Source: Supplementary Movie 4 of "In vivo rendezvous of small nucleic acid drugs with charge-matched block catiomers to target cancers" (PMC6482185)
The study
The authors mix small interfering RNA (siRNA) with a Y-shaped polymer, a positively charged poly(lysine) chain carrying two long PEG arms, and test this formulation (called uPIC) as a way to carry siRNA through the bloodstream of mice towards tumours.

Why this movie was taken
It is part of the blood circulation test; a companion movie films the same siRNA injected without polymer. An anaesthetised BALB/c mouse lies on the microscope stage and the dermis of its earlobe, with its blood vessels, is filmed by intravital confocal microscopy (20x objective, 10 µm optical slice). The siRNA carries the dye Alexa Fluor 647, shown in red; no other marker is described. It was mixed with polymer at a tenfold charge ratio (A/P = 10) and injected intravenously at 24 µg siRNA per mouse. Single panel. The printed clock runs from 0 to 120 min; recording was at video rate for 3 min, then one snapshot per minute, but how frames were sampled for the movie is not stated. Scale bar 100 µm.

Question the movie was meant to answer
Where does the siRNA fluorescence appear in the ear after injection, and how does its intensity change with time?

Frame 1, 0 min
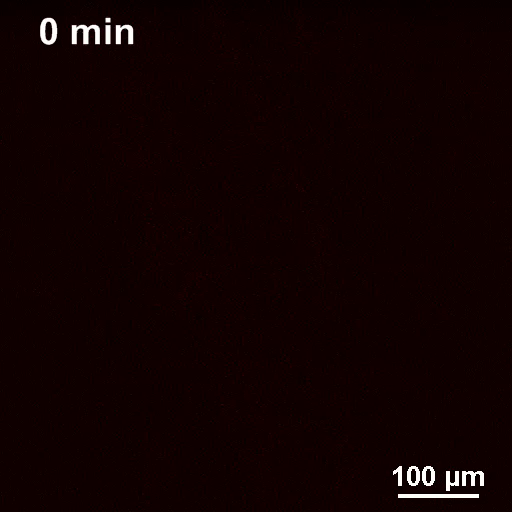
The living tissue here is the mouse earlobe dermis, where arterioles feed capillaries that drain into venules running through collagen, fibroblasts and hair follicles. Only the siRNA carries a dye, so Alexa Fluor 647 will reveal a vessel once plasma brings siRNA into it, and will reveal the dermis around it only if siRNA leaks out. An intravenous dose normally reaches the ear within seconds of leaving the injection vein, by way of the heart and lungs. Naked siRNA, about 13 kDa, is known from other work to be lost from blood within minutes, mainly through the glomerular filter, with nucleases cutting what remains. The polymer's lysines should bind the siRNA phosphates while its two PEG arms enlarge and shield the complex, probably slowing both losses. The fading of the vessel signal will therefore test how long siRNA stays in blood, although dye alone cannot distinguish intact siRNA from labelled fragments.

At 0 min the ear's blood carries no detectable siRNA: the field is almost black, and even strong brightening brings out only noise and compression texture, with no convincing vessel outline. The vessels are presumably present and perfused but unlabelled, and this dark tissue, with little autofluorescence, is the baseline for what follows.

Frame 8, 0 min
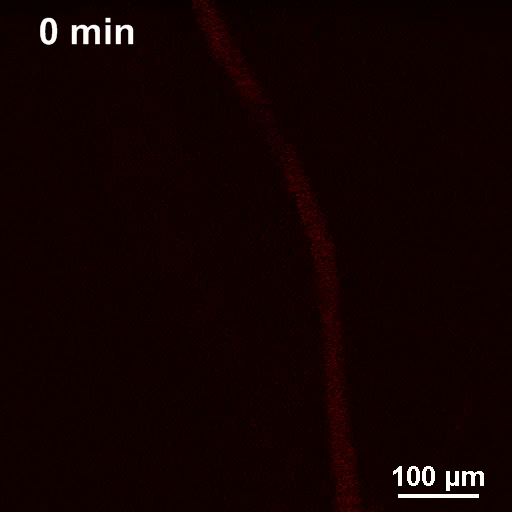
The first siRNA-laden blood has reached the ear and is filling one supply vessel, probably an arteriole. A single unbranched tube about 25-30 µm wide now carries Alexa Fluor 647 along its whole visible length, while the rest of the bed stays dark apart from a faint, thin second vessel near the lower right. Arterial blood arrives before capillaries and venules fill, so this order supports an arteriole, though no wall marker confirms it. The vessel went from undetectable to filled between neighbouring frames, as expected if blood at millimetres per second crosses this field in under a second; flow direction therefore cannot be read.

The signal is still weak, probably because this is the leading edge of the bolus. The vessel's dimmer, narrower stretch may dip out of the thin optical slice or be slightly constricted. The dermis alongside remains at baseline, so the siRNA shows no detectable leakage.

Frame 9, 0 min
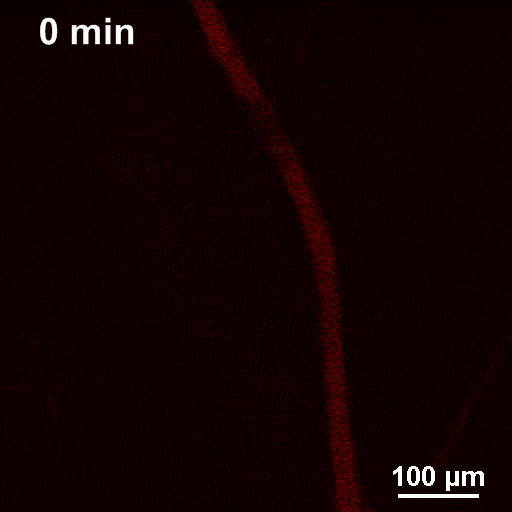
Plasma reaching the ear now carries more siRNA, as the denser part of the bolus follows its dilute leading edge. The main vessel nearly doubles in brightness above baseline along its whole visible length without measurably widening, so the gain reflects dye concentration in the lumen, not dilation. The printed clock puts neighbouring frames about 2 s apart, long enough for many heartbeats in a mouse, so the signal is still climbing well after the first labelled blood arrived. The injected volume probably spread out while mixing through the heart and lungs, and may still be entering from the injection vein, so the ear sees a ramp and not a sudden peak.

Blood is also beginning to carry siRNA into finer branches. The thin vessel that appeared with the arteriole is clearer, and very faint short segments on the far side of the field may be capillaries starting to fill, though they barely exceed noise. The supply vessel's lead over them still favours an arteriole. Its dim stretch stays in the same place as the rest brightens, so it is a fixed feature of the vessel's depth or calibre, not a passing gap in the bolus. The dermis remains dark, with no detectable leakage.

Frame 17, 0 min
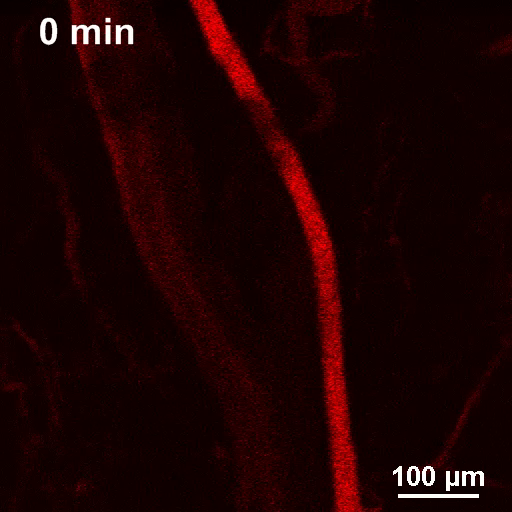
Labelled blood has now crossed the capillary bed and is draining into a large vein beside the arteriole. This second vessel, roughly 60-100 µm wide, appears only after the narrow supply vessel and the first capillary traces. That order, together with its greater width, strongly supports the arteriole-venule pairing proposed earlier.

The venule fills unevenly: siRNA first marks a thin stripe along the wall farther from the arteriole, then spreads in streaks across the lumen. Slow laminar flow probably keeps blood from an early-filling tributary against its own wall, while streams from longer capillary routes still bring unlabelled blood and dilute the total. Part of the dimness may also come from the vein lying partly outside the optical slice.

The arteriole brightens severalfold at nearly constant width, so its plasma siRNA is still climbing. Fine branches and loops, probably capillaries and small venules, emerge on both sides. Signal follows vessel-shaped paths while the dermis between them stays dark, so this spread reflects perfusion, with no detectable leakage.

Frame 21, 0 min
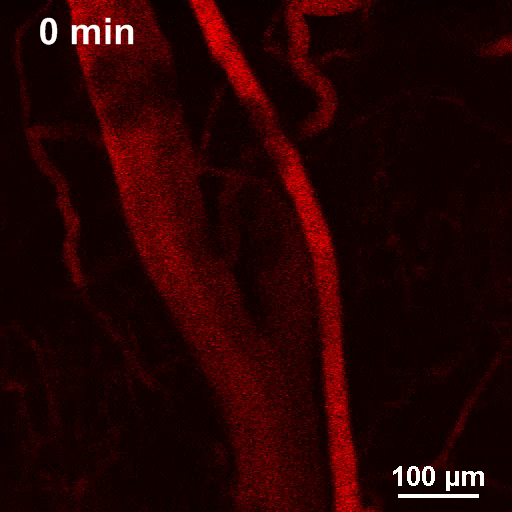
The ear's veins are now receiving the bulk of the first pass, as labelled blood from slower capillary routes catches up. The venule brightens more than twofold across its lumen in about 8 s, and the convoluted vessels beside the arteriole fill too. The arteriole has stopped climbing and is a few per cent dimmer, while the early-filling thin vessel merely holds level. The crest of the bolus has therefore probably just passed the arterial side, which is dilution by mixing rather than clearance from the blood.

A fainter second limb now joins the vein on the arteriole side, leaving a dark wedge of dermis between them. The brighter and dimmer streams stay side by side in the wider trunk, which supports laminar flow and implies drainage from limbs to trunk, since veins converge downstream.

The upper vein has a fixed dim band roughly in line with the arteriole's dim stretch, so shading by an overlying hair or gland may explain both better than depth or calibre. No leakage is detectable.

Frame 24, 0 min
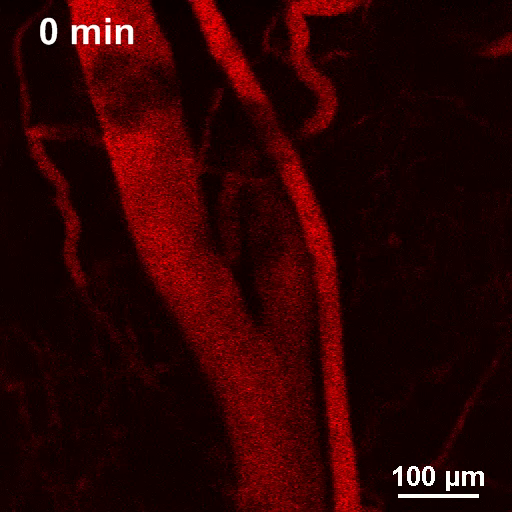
The ear's arterial and venous blood are converging on a similar siRNA concentration, as the first pass finishes draining and the dose mixes through the circulation. The large vein brightens steadily until its upper limb matches most of the arteriole, while the arteriole falls by no more than a few per cent and the thin early-filling vessel stays level. This fits a bolus crest that has left the arterial side and is now emerging from the capillaries. It also suggests that the ear's microvessels trap little siRNA, although brightness in one optical slice cannot measure extraction.

The limb on the arteriole side is still catching up, nearly doubling but remaining at about half its partner's level, probably because it drains longer or slower capillary routes. Its stream keeps the trunk dimmer along that side, but the relative contrast is shrinking as later blood arrives labelled.

The vein's dim band persists with sharp edges as blood around it brightens, strengthening the shading explanation. The dermal wedge between the limbs stays dark, so no leakage is detectable.

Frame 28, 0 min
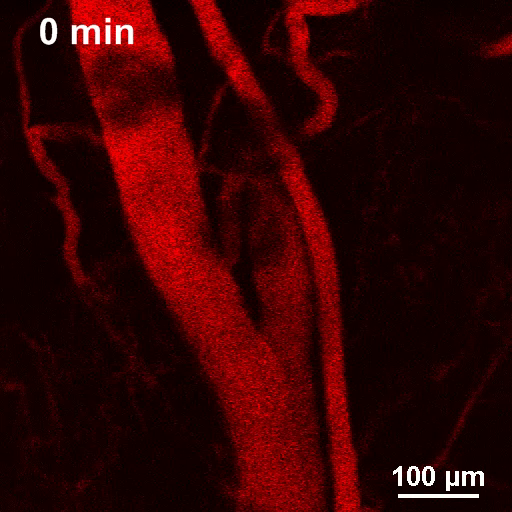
The ear's veins have now caught up with, and in the upper limb passed, most of the arteriole in siRNA signal, as the crest of the first pass drains from the capillaries while slightly more dilute blood arrives behind it. The limb farther from the arteriole gains about a quarter in some 8 s, while the arteriole stays level or falls by up to 4%. Continued venous gain makes a crossover more likely than simple convergence: venous blood reports what entered the ear earlier. The small arterial change fits mixing better than clearance, and the vein's gain shows that the labelled dose is passing through, not disappearing.

The arteriole-side limb gains as much signal as its partner, a larger fraction of its own level, yet still carries poorer blood. Where the limbs merge, an oblique boundary between richer and poorer blood still runs into the trunk, with less relative contrast than before, which supports laminar flow with little cross-mixing. This limb fades upstream at a fixed place, probably because it leaves the optical slice or is shaded. The dermis remains nearly dark, with no detectable leakage.

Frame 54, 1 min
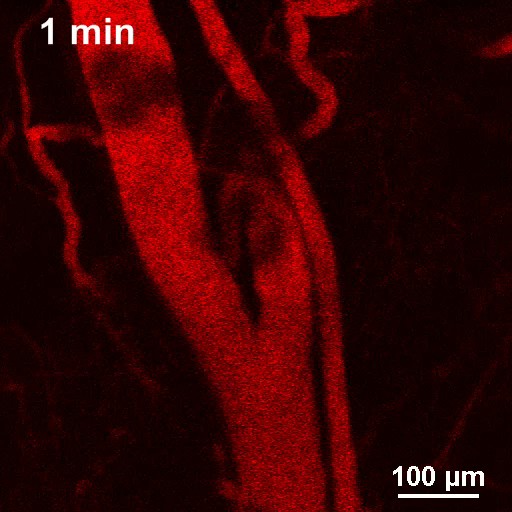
The ear's blood is approaching a uniform siRNA concentration, as the slowest capillary routes finally deliver labelled blood to the vein. The arteriole-side limb brightens early in this interval, then levels off close to its partner. The oblique boundary in the trunk disappears with it. The two streams need not have begun mixing: once both carry similar siRNA, the dye can no longer distinguish them. This supports the earlier idea that the limb lagged because its drainage was slow, not because its tissue trapped siRNA.

The arteriole fades a little further and is now slightly dimmer than the vein's upper limb, probably from continued mixing through the body plus early loss, which cannot be separated here. The arteriole-side limb's upstream end stays dim with a rounded margin even as blood beside it fills, so depth or shading explains it better than unlabelled blood.

Some fine vessels sharpen while others fade, probably a slight focus shift. At about one minute siRNA remains abundant in blood. The dermis is still nearly dark, with a barely measurable rise in places that cannot yet be told from light spilling out of nearby vessels.

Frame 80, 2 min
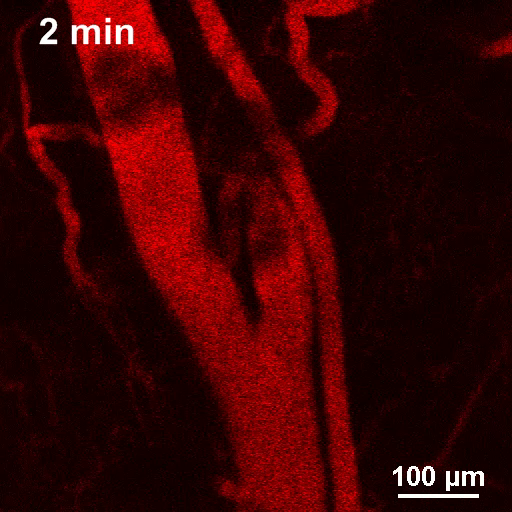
The ear's blood now holds a nearly steady level of siRNA: the first-pass mixing is essentially over, and loss is too slow to see across this interval. The arteriole, both venous limbs and the trunk keep almost the same brightness, and any differences are no larger than the flicker between neighbouring frames. Because arterial and venous blood hold level together, supply to the ear and drainage from it are in balance, with no visible trapping in the microvessels.

In the companion movie of siRNA alone, vessel signal falls by more than a quarter between the first and second minutes, so this plateau fits polymer binding that slows renal filtration, though two minutes is short and the dye cannot show that the siRNA is intact.

The dim band and the rounded dim end of the arteriole-side limb stay in place, confirming fixed depth or shading effects. Faint fine vessels come and go, probably with small focus shifts. The dermis remains nearly dark but has risen very slightly between its capillaries, to about 3% of the vein's brightness; that is too little to tell early leakage from glow out of the thin slice.

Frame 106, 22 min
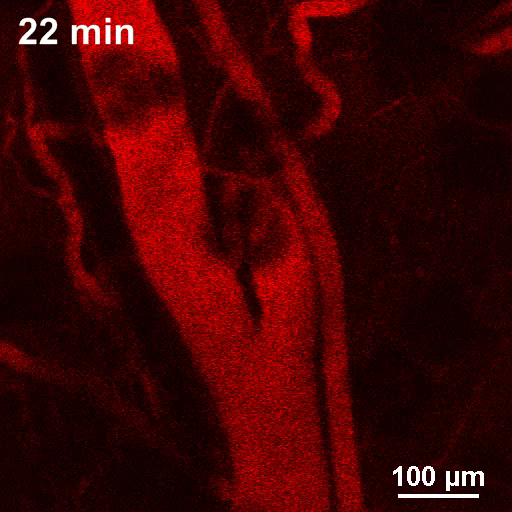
The blood is keeping its siRNA: 20 minutes on, the large vein is as bright as at 2 min. In the companion movie of siRNA alone, the vessels lose well over half of their first-minute signal by 3 min and hardly stand out from the tissue by 26 min, which strengthens the case that the polymer slows renal loss. At A/P = 10, surplus polymer probably helps, because an siRNA that comes loose can be bound again before the kidney filters it. Retained dye still does not prove intact siRNA.

A small share of the label now appears outside the vessels. Over roughly 12 min the dermis between still-visible capillaries gains a diffuse haze, from about 3% to 8% of the vein's brightness, around unlabelled rounded bodies 50-60 µm across, probably hair follicles with their glands. Blood glow alone should have stayed level with the vein, and siRNA without polymer produces the same follicle-sparing pattern, so slow leakage into the interstitium is likely. Drift may add out-of-focus light; whether complexes, loose siRNA or fragments leak is unknown.

The vein trunk also widens modestly, to about 120 µm. The arteriole's upper part dims while the vein does not, and some fine vessels emerge as others fade; both fit tissue drift better than arterial clearance or new perfusion.

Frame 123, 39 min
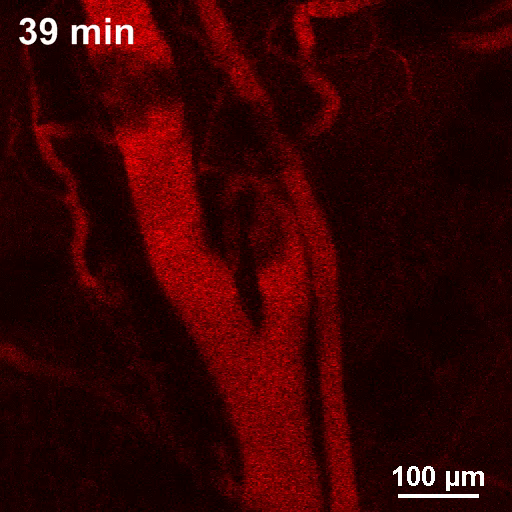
The blood still holds most of its siRNA at 39 min, while the large vein now presents a narrower lumen. The vein's upper limb, its trunk and the arteriole all dim by roughly 10%, and the finer vessels dim too. Fading this even across vessels of different calibre is what slow removal from a shared plasma pool would give, although a change of depth could still add to it.

The vein narrows gradually: its trunk goes from roughly 120 to 93 µm across and its upper limb from about 100 to 84 µm, and the dermal wedge between the limbs widens, while the arteriole keeps nearly the same calibre. Veins are thin-walled and compliant, so lower filling pressure, cooling or venous constriction under anaesthesia could shrink them. Alternatively, the thin optical slice may have drifted away from the vein's midline; the fine vessels that sharpen, fade or newly appear beside the arteriole favour some drift.

The dermal haze around the dark follicles has stopped building up and eases slightly. If it is leaked label, escape from the capillaries is now roughly matched, or just exceeded, by return to blood or lymph. No vessel shows a halo, so any leak is spread through the bed and not a local tear.

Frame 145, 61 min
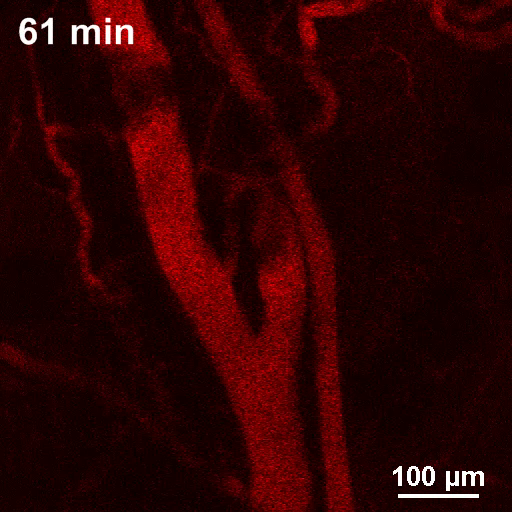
The large vein is probably shrinking for real, while its blood slowly loses siRNA. The trunk narrows gradually from about 93 to 70 µm and the upper limb narrows less, while the arteriole keeps nearly the same calibre. The fine vessel on the vein's far side moves in with the vein wall, and the lower arteriole also shifts slightly toward the trunk, whereas vessels beyond the arteriole mostly hold position. Tissue closing in around an emptying vein explains this better than the slice drift considered earlier, though some drift remains likely. Reduced filling or venous constriction under prolonged anaesthesia or cooling could be responsible, but the movie cannot tell which.

The vein, arteriole and several finer vessels dim modestly together, the vein's upper limb by about 15%, as expected if plasma siRNA is falling, yet all stay well filled at one hour. Flowing blood replaces bleached dye, so bleaching should contribute little. The dermal haze fades along with the vessels and does not build up. That fits label washing back into blood or lymph as plasma siRNA falls, but out-of-focus blood would fade in the same way, so this interval alone cannot decide between them.

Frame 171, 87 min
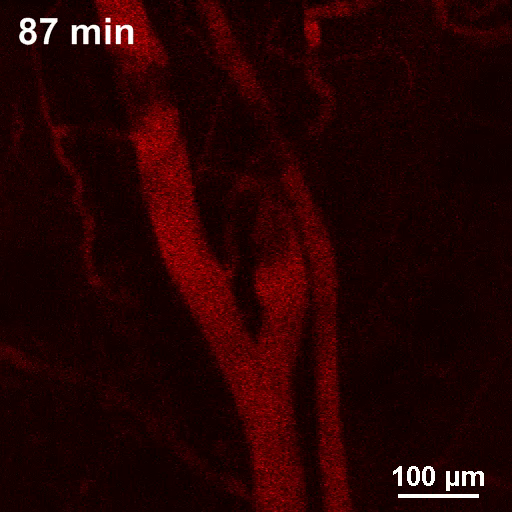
The blood is losing siRNA visibly but slowly. Between 61 and 87 min the large vein, the arteriole and the finer vessels all dim gradually by roughly 15-20%, with no sudden step. Because vessels of different depth and calibre fade together, falling plasma siRNA explains this better than focus drift, although drift probably adds to the stronger fading of some fine vessels. A likely route is slow exchange: siRNA that comes off its polymer is filtered by the kidney unless it is bound again, while liver and spleen may take up some complexes. The ear cannot show which organ removes it.

The dermal haze fades along with the vessels, and the dark follicle outlines grow fainter with it. This fading does not argue against leakage: in the companion movie of siRNA alone, an unmistakable haze around follicles also drains from the dermis, losing most of its signal between 26 and 90 min. Leaked label that can return to blood or lymph should follow falling plasma siRNA in this way.

The vein keeps shrinking, but more slowly: its upper limb goes from roughly 70 to 60 µm, and the fine vessel on its far side moves in again. The arteriole holds its calibre, which still favours venous emptying or constriction.

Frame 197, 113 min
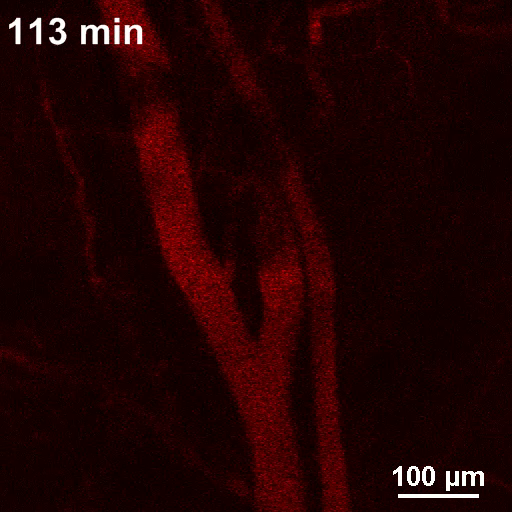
The blood continues to lose siRNA gradually, yet after nearly two hours it still carries enough to fill the vein and arteriole well above the starting baseline. The vein fades by about a fifth and the arteriole by about a quarter, without a sudden step, which fits continuing slow removal from a shared plasma pool. The finer vessels sink towards the noise; falling plasma siRNA and slight drift explain this better than closure.

The fading lumens also make a useful test: siRNA stuck to the vessel wall should now stand out. No bright rim or persistent clumps appear, whereas the companion movie of siRNA alone does show bright lines along its vessels once their lumens have emptied, probably label in or around the walls. The PEG arms probably help keep the positively charged polymer from binding the endothelium's negatively charged glycocalyx or forming large aggregates. The dermal haze has sunk further but remains slightly above the starting level, so the siRNA lost from blood is not collecting here.

The arteriole-side limb narrows modestly, from roughly 60 to 50 µm, while the trunk and other limb change little and the arteriole holds its calibre. Venous shrinkage is therefore nearly complete, although dimmer edges may exaggerate what remains.

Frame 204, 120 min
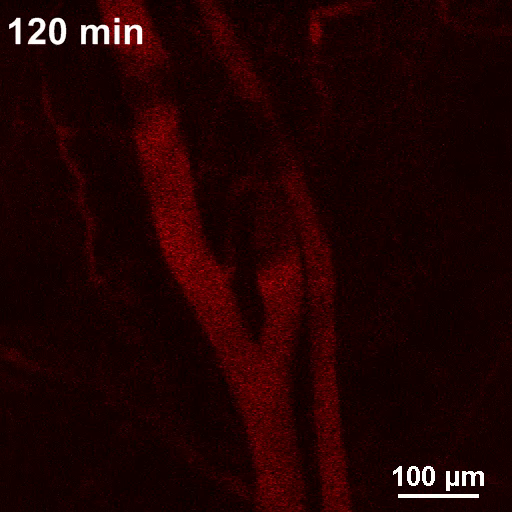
The blood reaches the two-hour end point still carrying siRNA, with the vein at about half its 22 min brightness. Over these last seven minutes the vein dims by only about 5% and the arteriole by no more than the flicker between frames. That is about what the decline since 22 min predicts, since it halves the vein's signal roughly every 90-110 min, so slow removal is probably continuing unchanged. Both lumens remain evenly filled well above the starting baseline, as expected if polymer-bound siRNA still recirculates, perhaps with loose siRNA being rebound before the kidney filters it. The companion movie, in which siRNA alone leaves the vessels within minutes, makes simple slow clearance of the siRNA itself unlikely. Dye in this movie cannot show that the siRNA is intact.

The vein and arteriole hold their calibres, supporting the view that venous shrinkage has almost stopped. The fine vessels come and go near the noise, so no closure can be inferred. A faint dermal haze remains, well below its level at 22 min, so the probable leak leaves little label behind in this tissue. No wall rim appears, although a thin endothelial coat would be missed.

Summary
The ear's arterioles, capillaries and veins sample circulating blood, so Alexa Fluor 647 brightness follows the siRNA dose carried in plasma. Within the frames stamped 0 min, the dark tissue gained a labelled arteriole first, then capillaries, then a large vein fed by two limbs. The arteriole peaked about 20 s after first arrival and then dimmed slightly while the vein filled, which fits a bolus passing through the bed. By about 1 min the lagging limb had caught up and the vein's upper limb outshone most of the arteriole. The vein then held level from 2 to 22 min. From then on, vessels of different calibres faded together and gradually, leaving the vein at about half its plateau, and still filled, at 120 min. Polymer binding and PEG shielding probably slow renal filtration, while surplus polymer may rebind loose siRNA. Between about 3 and 15 min the dermis gained a faint haze around dark follicles, reaching about 8% of the vein's brightness, and it later faded with the blood; slow leakage is the likeliest cause. The vein trunk narrowed to about half its width, mostly by 87 min, while the arteriole kept its calibre.

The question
The siRNA signal appears inside blood vessels and most of it stays there; a small share probably leaks into the dermis. It rises during the first pass, holds level for about 20 min, then declines slowly over two hours without disappearing. The clock advances by about 2 s per frame for 3 min and then by 1 min per frame, so the late decline can be timed: the vein halves in roughly 90-110 min, a rough figure because drift and narrowing also change brightness, and parts of the arteriole fade faster. The companion movie of siRNA alone supports crediting the polymer: its vessels lose over half of their first-minute signal by 3 min, and by 26 min they hardly stand out from a dermis hazy with leaked label. It is one other animal. Dye here cannot prove intact siRNA, but a companion movie of dual-labelled siRNA with polymer keeps a high FRET signal in blood to 120 min.

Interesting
1. The vein trunk narrows from roughly 120 to 55-60 µm while the neighbouring arteriole keeps its calibre. Another filmed vein, in the companion FRET movie with polymer, narrows similarly, from about 120 to 60 µm, so this is unlikely to be slice drift alone. Lower venous filling or constriction under anaesthesia or cooling could cause it. I am confident of the narrowing but not of its cause. Z-stacks with a vessel-wall marker, warming and an uninjected control would test it.

2. The dermal haze rises while vein brightness is flat and spares round follicles, as leaked siRNA does without polymer. I am fairly confident that label leaks, but not of its form. FRET-labelled siRNA with labelled polymer, read in the interstitium, would separate complexes from loose siRNA and fragments; an inert large dextran would control for out-of-focus blood.

3. The arteriole-side limb fills late, leaving rich and poor streams side by side in the trunk. This suggests unequal capillary transit times and laminar flow; I am fairly confident. Fast imaging of an inert plasma dye and labelled red cells would separate slow flow from siRNA retention.

